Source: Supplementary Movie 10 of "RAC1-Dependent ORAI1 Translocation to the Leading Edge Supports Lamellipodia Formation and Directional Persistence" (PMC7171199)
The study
The authors use cultured human U2OS osteosarcoma cells to study the plasma membrane calcium channel ORAI1 in migrating cells, and its relation to the small GTPase RAC1 and to cortactin (CTTN), a regulator and marker of lamellipodia.

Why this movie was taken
It is one of three matching movies of live cells stably expressing Flag-tagged RAC1: wild-type (Movie 8), constitutively active G12V (Movie 9) or dominant negative T17N (this movie). Cells were transiently transfected with ORAI1-GFP (green) and mCherry-CTTN (red) and filmed by wide-field epifluorescence in L-15 medium with 10% FBS. It is a single panel with both channels merged. The red circle appears to be the region where fluorescence was measured over time. Stated timing is one frame every 3 s for 4 min, but the file has 124 frames, more than this gives, so the exact timing is unsure; no clock is printed. Scale bar 10 µm.

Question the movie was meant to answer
How do ORAI1-GFP and mCherry-CTTN signals and the cell edge behave over time in cells expressing RAC1 T17N?

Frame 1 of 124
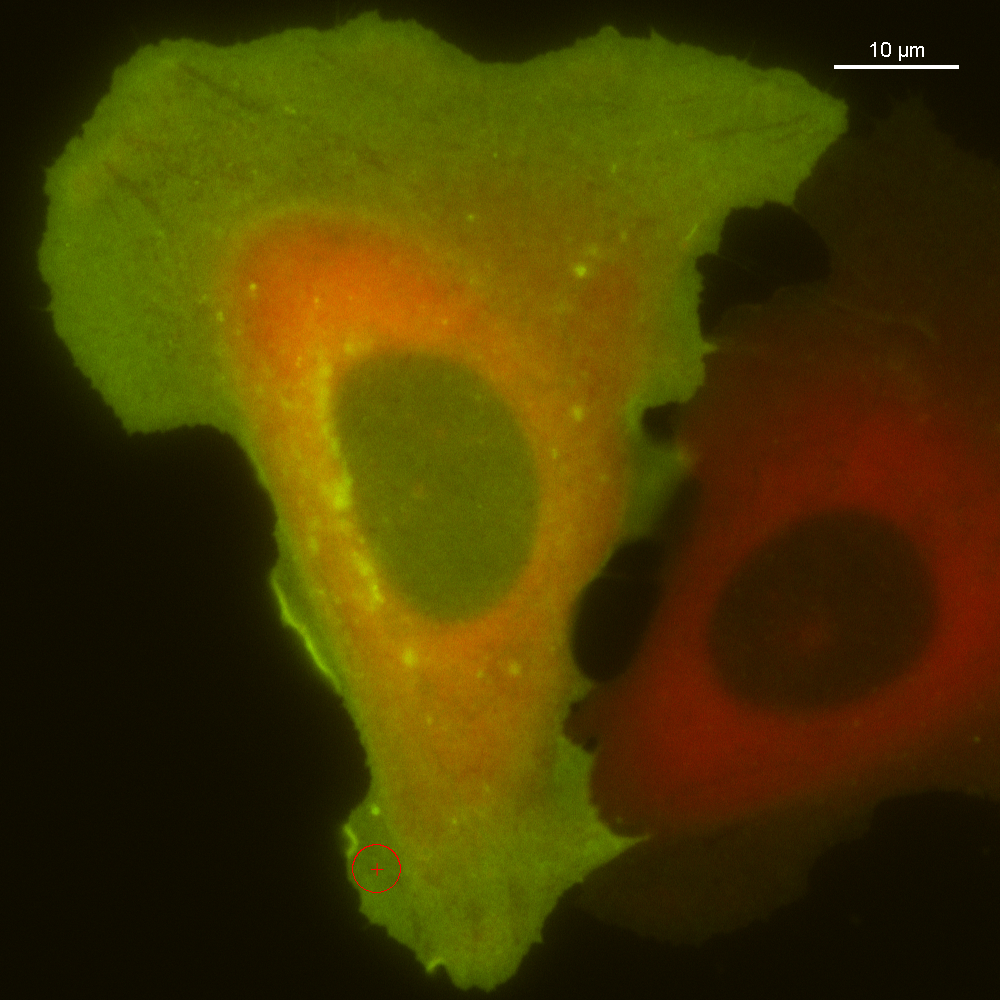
A migrating U2OS cell advances by pushing out lamellipodia: GTP-loaded RAC1 activates the WAVE complex, Arp2/3 then builds branched actin under the membrane, and cortactin binds and stabilises those branches. ORAI1 is the plasma membrane channel that STIM1 opens when ER calcium stores run low. RAC1 T17N binds exchange factors without becoming active, so it should starve endogenous RAC1 of activation. The movie tests whether ORAI1 and cortactin still gather at the edge, and whether that edge still moves, under this block.

The main cell is well spread, with a broad thin lamella at one end and a narrower, flat end opposite, where the measurement circle sits just inside the margin. Toward the neighbour it also holds out a small ORAI1-bearing flap, separated from the lamella by a small open gap. ORAI1-GFP covers the thin lamella fairly evenly, as expected for a membrane protein, while puncta beside the nucleus are probably Golgi or endosomal pools. mCherry-CTTN is strongest in the thick cytoplasm around the nucleus, largely because more cytosol lies in the wide-field light path there, and neither marker forms a continuous band along the broad front. Only short stretches of the side and narrow-end margins are bright, with about the same mix of ORAI1 and CTTN as the lamella, probably folded membrane or small ruffles. The neighbour shows mostly CTTN. One frame cannot show whether any edge is moving.

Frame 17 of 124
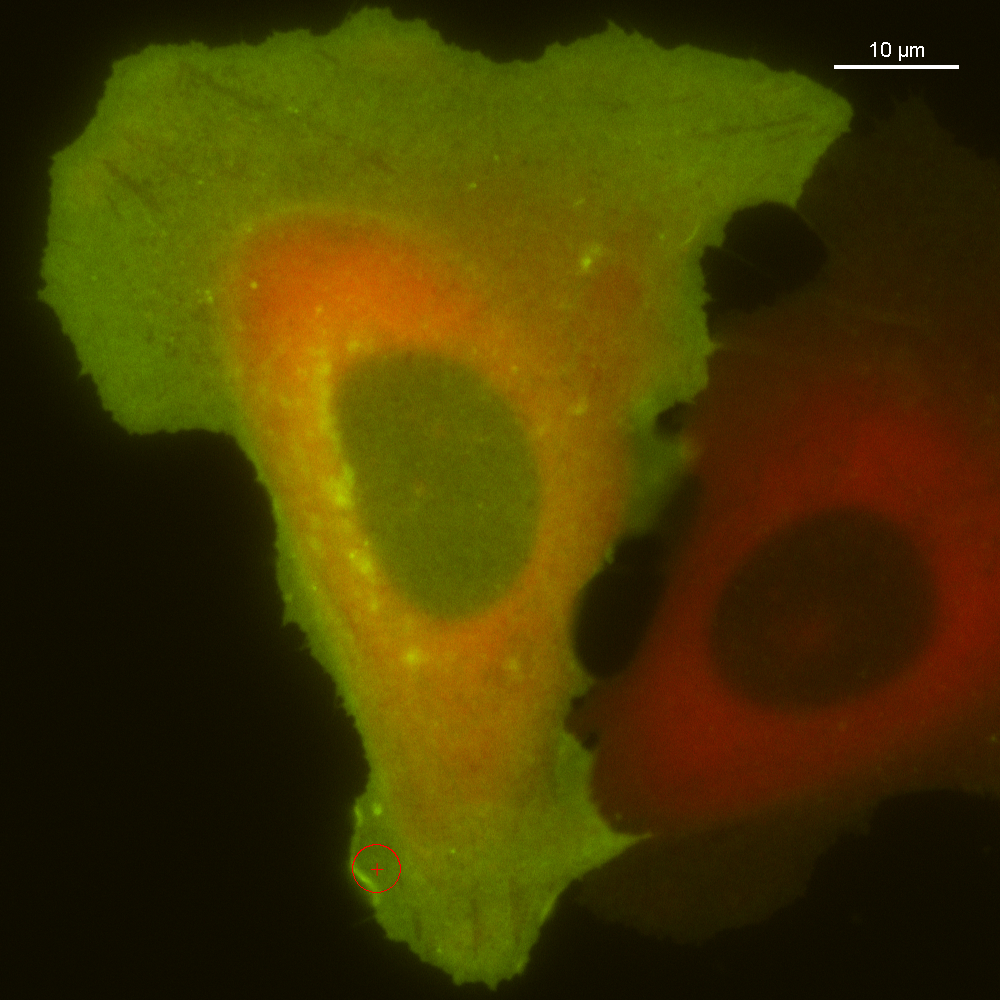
The cell's edge activity stays local and short-lived: small membrane folds rise and collapse, and most margins lose a little ground afterwards. The long ORAI1-GFP ridge on the side margin holds for about five frames, then breaks up and is nearly gone by about frame 13, leaving a jagged edge drawn in by up to about 0.8 µm. That fits a ruffle collapsing as its membrane withdraws better than a lamellipodium advancing. At the narrow end, the earlier bright rims fade, the margin draws in by up to about 0.9 µm and a thin spike is left beside the measurement circle. A new short ridge then appears inside the circle at about frame 15. It is probably another fold, so a rise measured there need not mean ORAI1 recruitment, as doubled membrane alone would brighten the signal.

These folds brighten in both ORAI1 and CTTN, in about the proportion of the flat lamella, so neither protein is clearly enriched over the other. In unblocked U2OS ruffles the two also stay in proportion (PMC5428229), so this ratio alone cannot separate folding from joint recruitment. The broad front shifts by less than about a micrometre. The one steady extension is toward the neighbour, where the lamella and the cell's own flap begin to close the gap between them, from about 6 to 4 µm². Perinuclear ORAI1 puncta rearrange, so vesicle traffic continues.

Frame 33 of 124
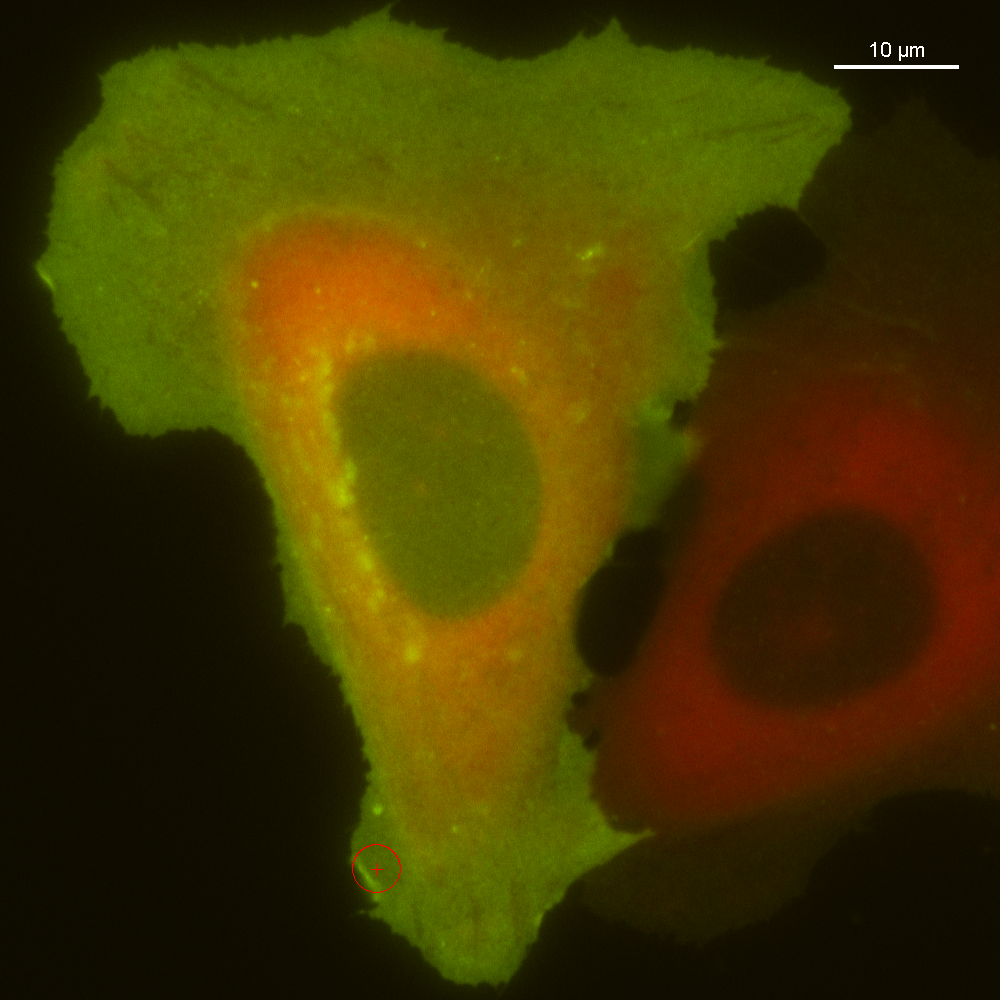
The cell still remodels its edge in small patches, and its clearest advance is toward the neighbour. There the lamella and the flap, two lobes of the same cell, extend by up to about 1.3 µm and shrink the gap between them from about 4 to 2 µm². T17N has therefore not abolished protrusion here. The free outer flank draws in by up to about 0.9 µm in places, and its margin and the broad front become more pointed. The sharp tips are probably adhesion points holding while the membrane between them pulls back.

The ORAI1-GFP ridge in the measurement circle lengthens without brightening further, then thins by the end, while the margin hardly advances. A similar ridge runs along the opposite flank of the narrow end from about frame 17 to 33, and a short one rises and fades at a corner of the broad front around frames 20 to 29. Another appears on the outer flank at about frame 27, at the tip of a small point. All carry about the lamella's own mix of ORAI1 and CTTN. That favours folded membrane over selective recruitment of either protein, though joint enrichment cannot be excluded without a neutral membrane marker.

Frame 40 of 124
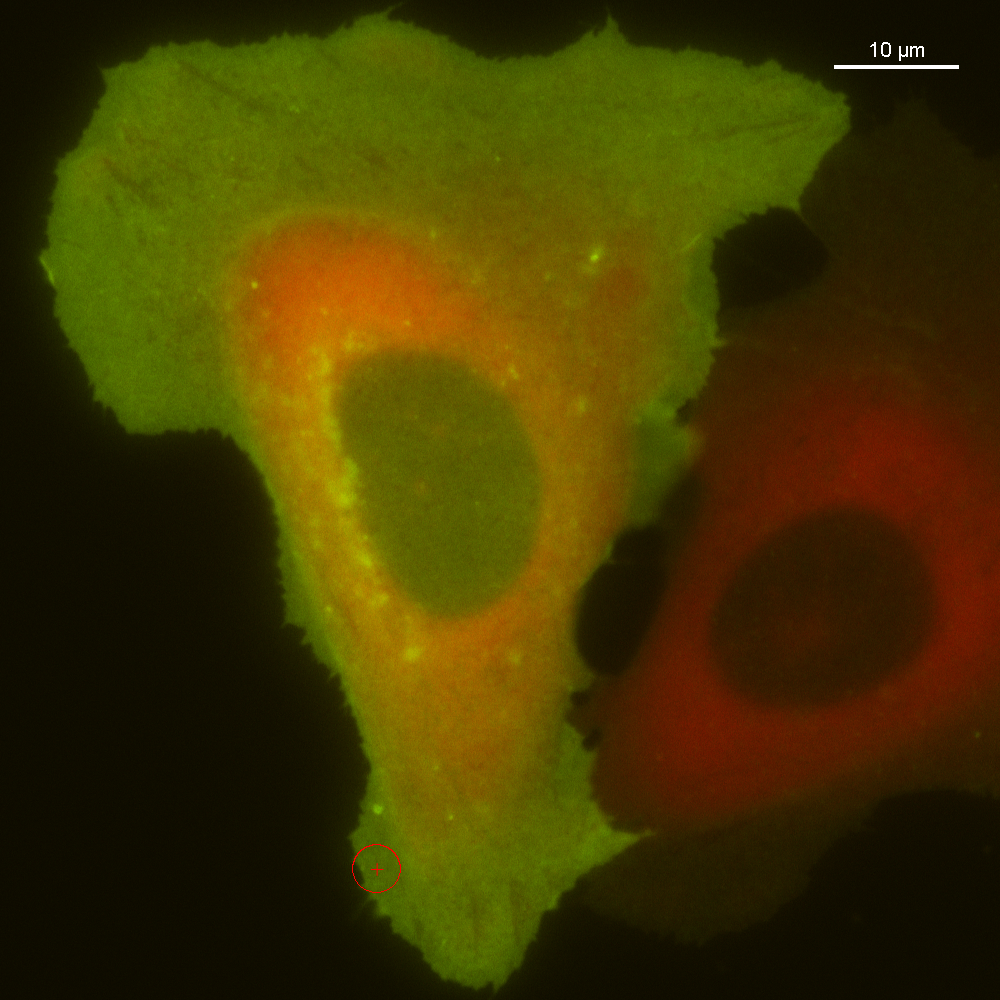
The fold in the measurement circle completes its life cycle: its ORAI1-GFP ridge thins over the first few frames and is gone by about frame 38, and the membrane it leaves is no brighter than the lamella around it. The margin there does not move out as the ridge disappears; it notches inward by up to about half a micrometre. The folded membrane has therefore probably flattened or been drawn back rather than fed a protrusion. A measured ORAI1 peak here would be brief and would end without advance.

The fold on the outer flank lasts longer, but it dims and shortens as it shifts inward by a fraction of a micrometre with its margin. That suggests a small ruffle or curled edge on a withdrawing membrane, with no CTTN beyond the lamella's own proportion. Toward the neighbour the opposite happens: the lamella and the flap keep approaching, and the gap between them is now only a slit. The broad front stays essentially in place, as expected if T17N limits RAC1-driven actin assembly, though this cell alone cannot prove the cause. ORAI1-positive puncta near the nucleus keep rearranging, so intracellular traffic continues while the free edge stalls.

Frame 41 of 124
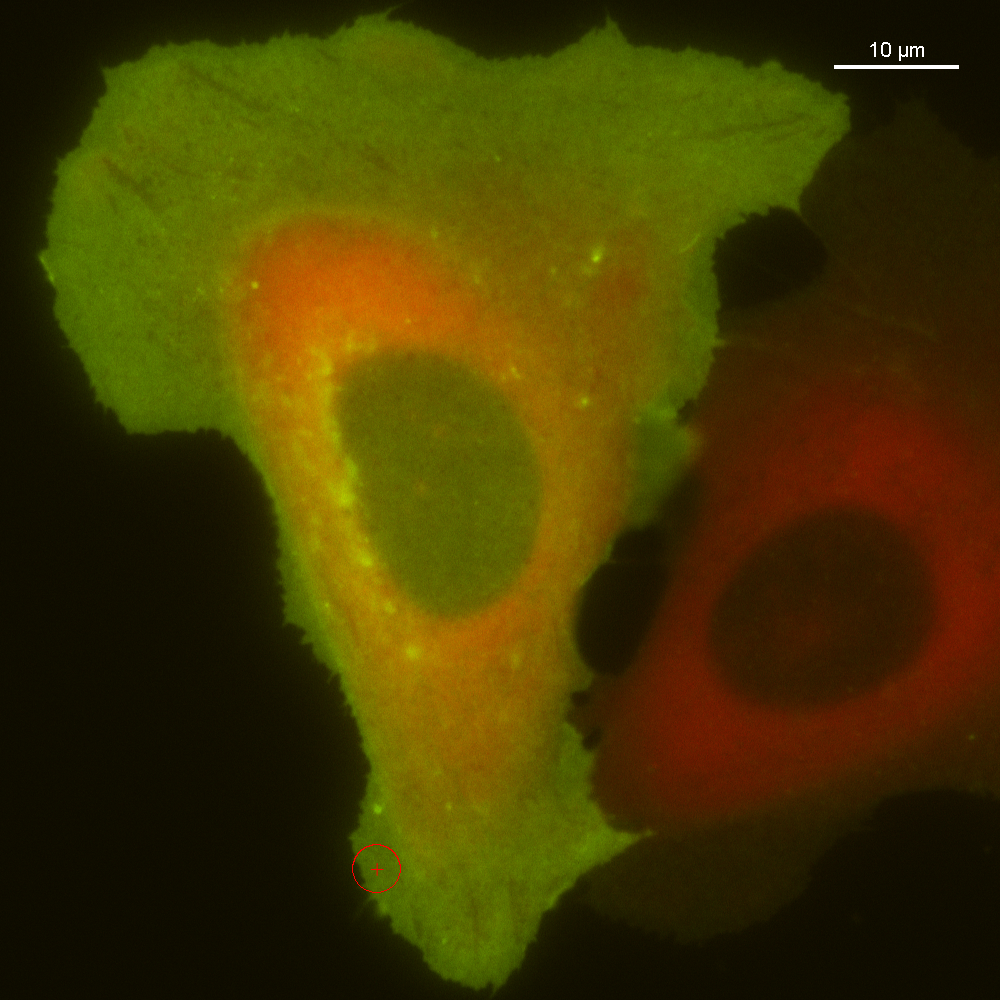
The cell's margins hold still over this single frame step: the broad front, the side facing the neighbour and the narrow end keep their outlines to within about 0.2 µm. No new ORAI1-GFP ridge forms in the measurement circle, so the membrane there stays flat after its fold was lost. The small fold on the outer flank persists, and a short new ridge becomes visible on the narrow end's flank opposite the circle. CTTN still forms no band at any edge. This agrees with weak branched actin assembly under T17N, but a pause this short would also be ordinary for an unblocked cell.

What changes is inside the cell: ORAI1-positive puncta beside the nucleus shift and vary in brightness, and a few small ones become visible where the lamella meets the thicker cytoplasm. They are probably endosomal or secretory carriers moving on microtubules, although vesicles drifting through focus would look similar in wide field. Both cells also brighten together by about 2%, probably a recording pause or lamp change, so neither that rise nor the exact length of this step is biological evidence. None of the puncta can be seen fusing with the membrane, so this step gives no evidence of ORAI1 delivery to the edge.

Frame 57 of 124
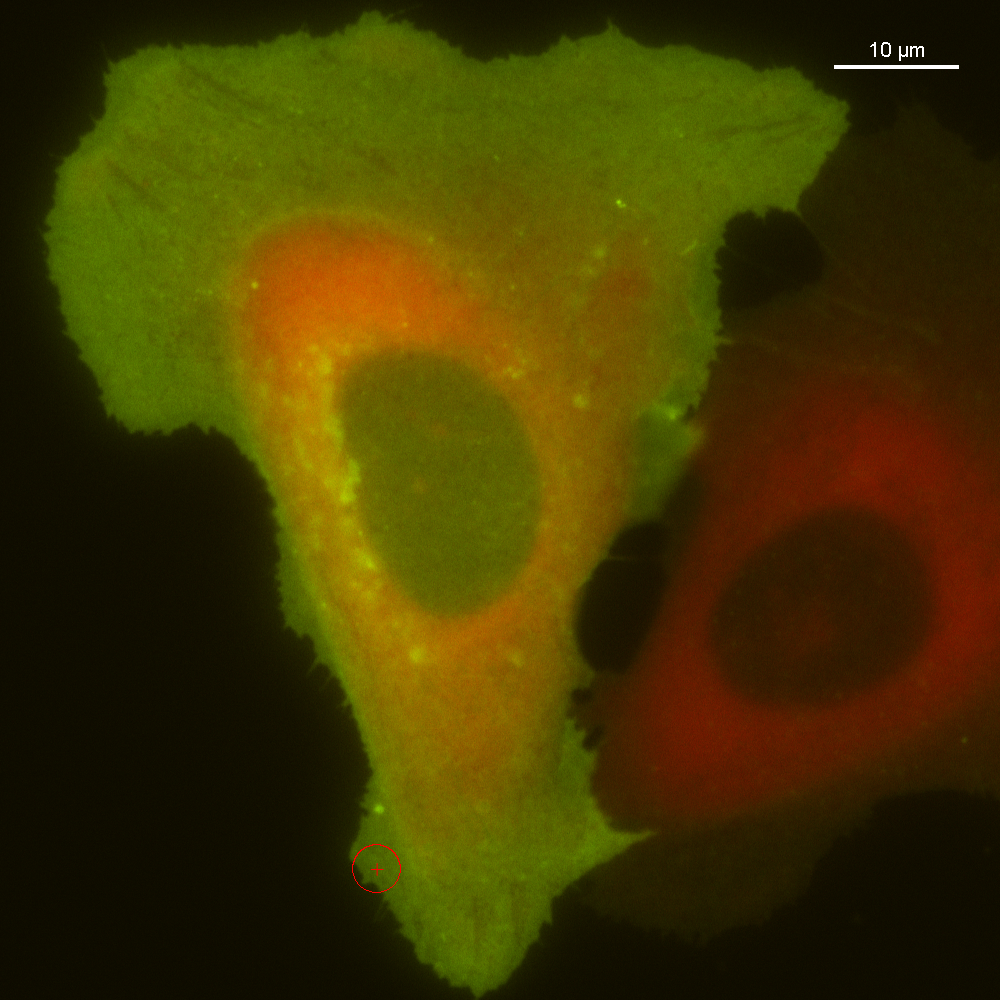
Two lobes of the cell now meet beside the neighbour. The lamella reaches its own flap, the gap between them is reduced to a small slit, and ORAI1-GFP brightens steadily from about frame 45 exactly where their margins meet. This is probably membrane of one lobe overlapping or folding against the other, since doubled membrane would brighten there. No extra CTTN accompanies it, so it does not look like a cortactin-rich lamellipodium.

Elsewhere the folds end as before. The outer-flank ridge fades by about frame 46, and the one on the narrow end's flank opposite the circle by about frame 49, both with no advance beneath them. Folds resolving without advance strengthen the view that these are brief membrane ruffles.

The margin at the measurement circle is pulled in by up to about 1.1 µm, with thin spikes left beside it, so a falling signal there would partly reflect cell leaving the region. The narrow tip holds or creeps forward slightly. Short stretches of the broad front fill out by less than a micrometre while others draw in, so residual protrusion remains but does not spread. Near the nucleus, a cluster of ORAI1 puncta disperses and a bright punctum appears farther toward the front, consistent with vesicle transport.

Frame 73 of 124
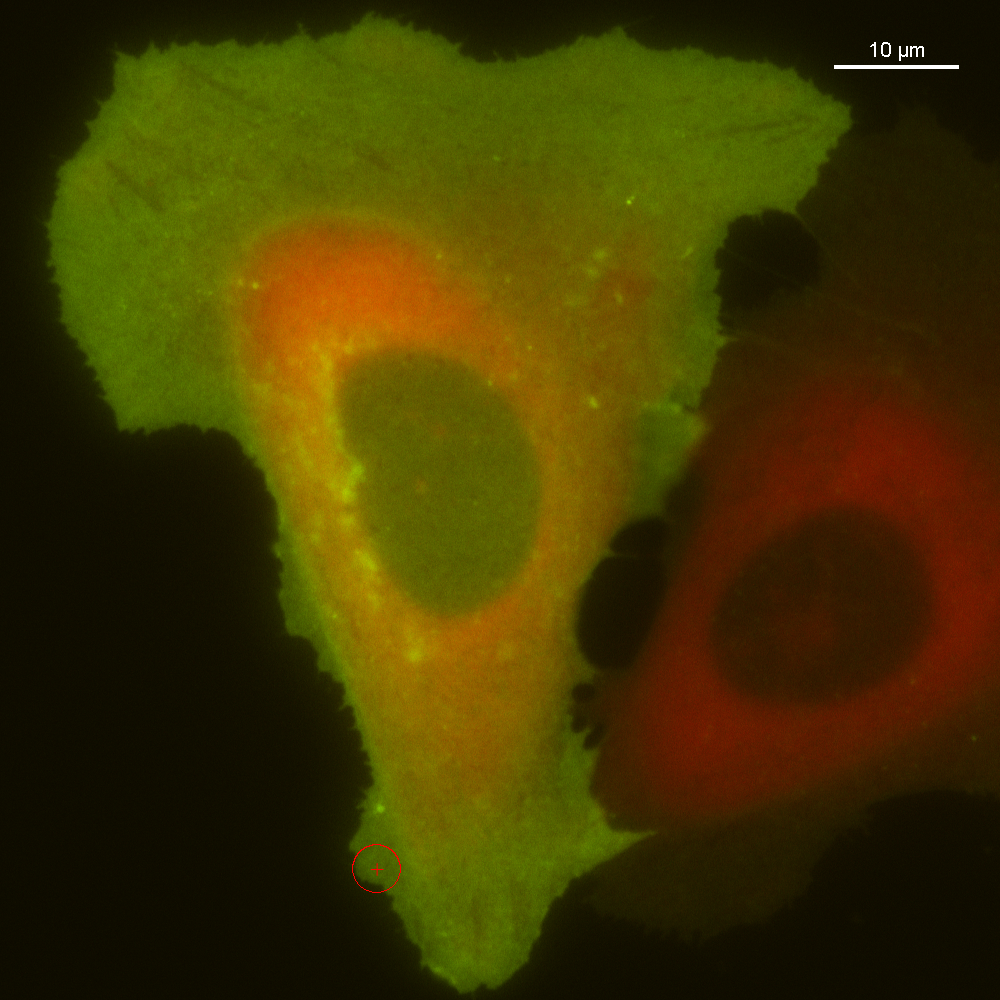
The cell loses a little ground at its outer flank, slowly and without any protrusive burst to offset it. That flank withdraws gradually by up to about half a micrometre, while the corner nearest the broad front sharpens, as if membrane were pulled in between points that still adhere. Contractility and adhesion release probably outweigh the weak actin assembly expected under T17N. Dark streaks in the outer lamella stay put; they may be contractile actin bundles that displace cytoplasm, but actin is not labelled.

Toward the neighbour the cell still creeps outward by up to about 0.7 µm, and the slit between the lamella and the flap nearly closes. The bright ORAI1-GFP patch where these lobes meet fades to a faint line, which fits overlapping membrane flattening as the two margins come together along a seam. The narrow end becomes blunter and a short ORAI1 ridge appears beside its tip at about frame 69, again without a clear CTTN band, but the measurement circle gains none. Some ORAI1 puncta shift by about a micrometre, whereas one near the thick cytoplasm barely moves, suggesting a mix of moving and tethered vesicles.

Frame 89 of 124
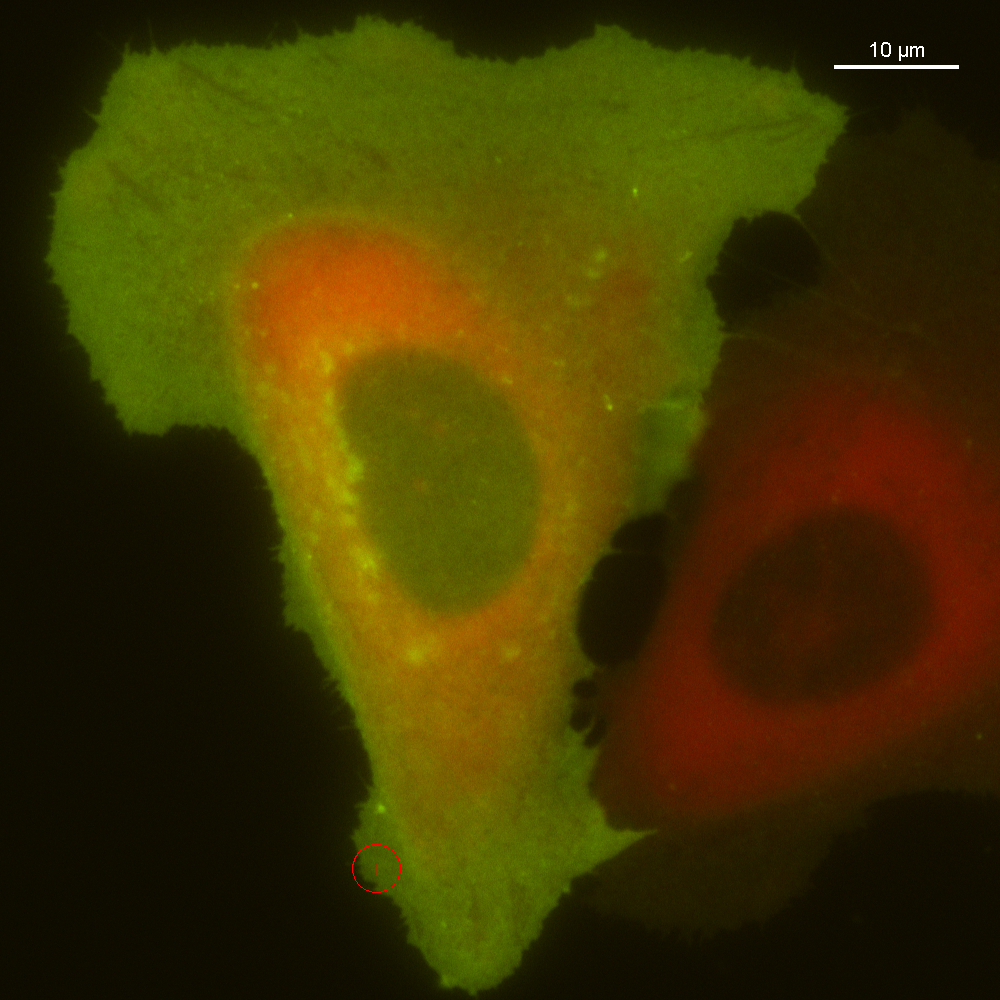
The cell keeps giving up small amounts of edge, and more fine spikes stand out along it. The outer flank, the long side and both sides of the narrow end draw in gradually by up to about 0.7 µm while the narrow tip holds. Thin spikes are most conspicuous on the long side. They are probably retraction fibres still anchored to the substrate as membrane withdraws, though filopodia, which can form without RAC1, would look similar. The broad front barely moves, and the margin beside the larger gap facing the neighbour pulls back by up to about 0.9 µm, so the earlier creep there has not continued.

The slit between the lamella and the flap closes by about frame 82, leaving only a thin ORAI1-GFP line where the two lobes of the cell abut or overlap. The short ORAI1-GFP ridge beside the narrow tip fades as its margin withdraws, though a small bright spot is present at that corner at the end. No edge gains a CTTN band, and the measurement circle gains no new ridge. Two ORAI1 puncta travel about a micrometre, while those bordering the thick perinuclear cytoplasm stay put, so transport continues without visible edge enrichment.

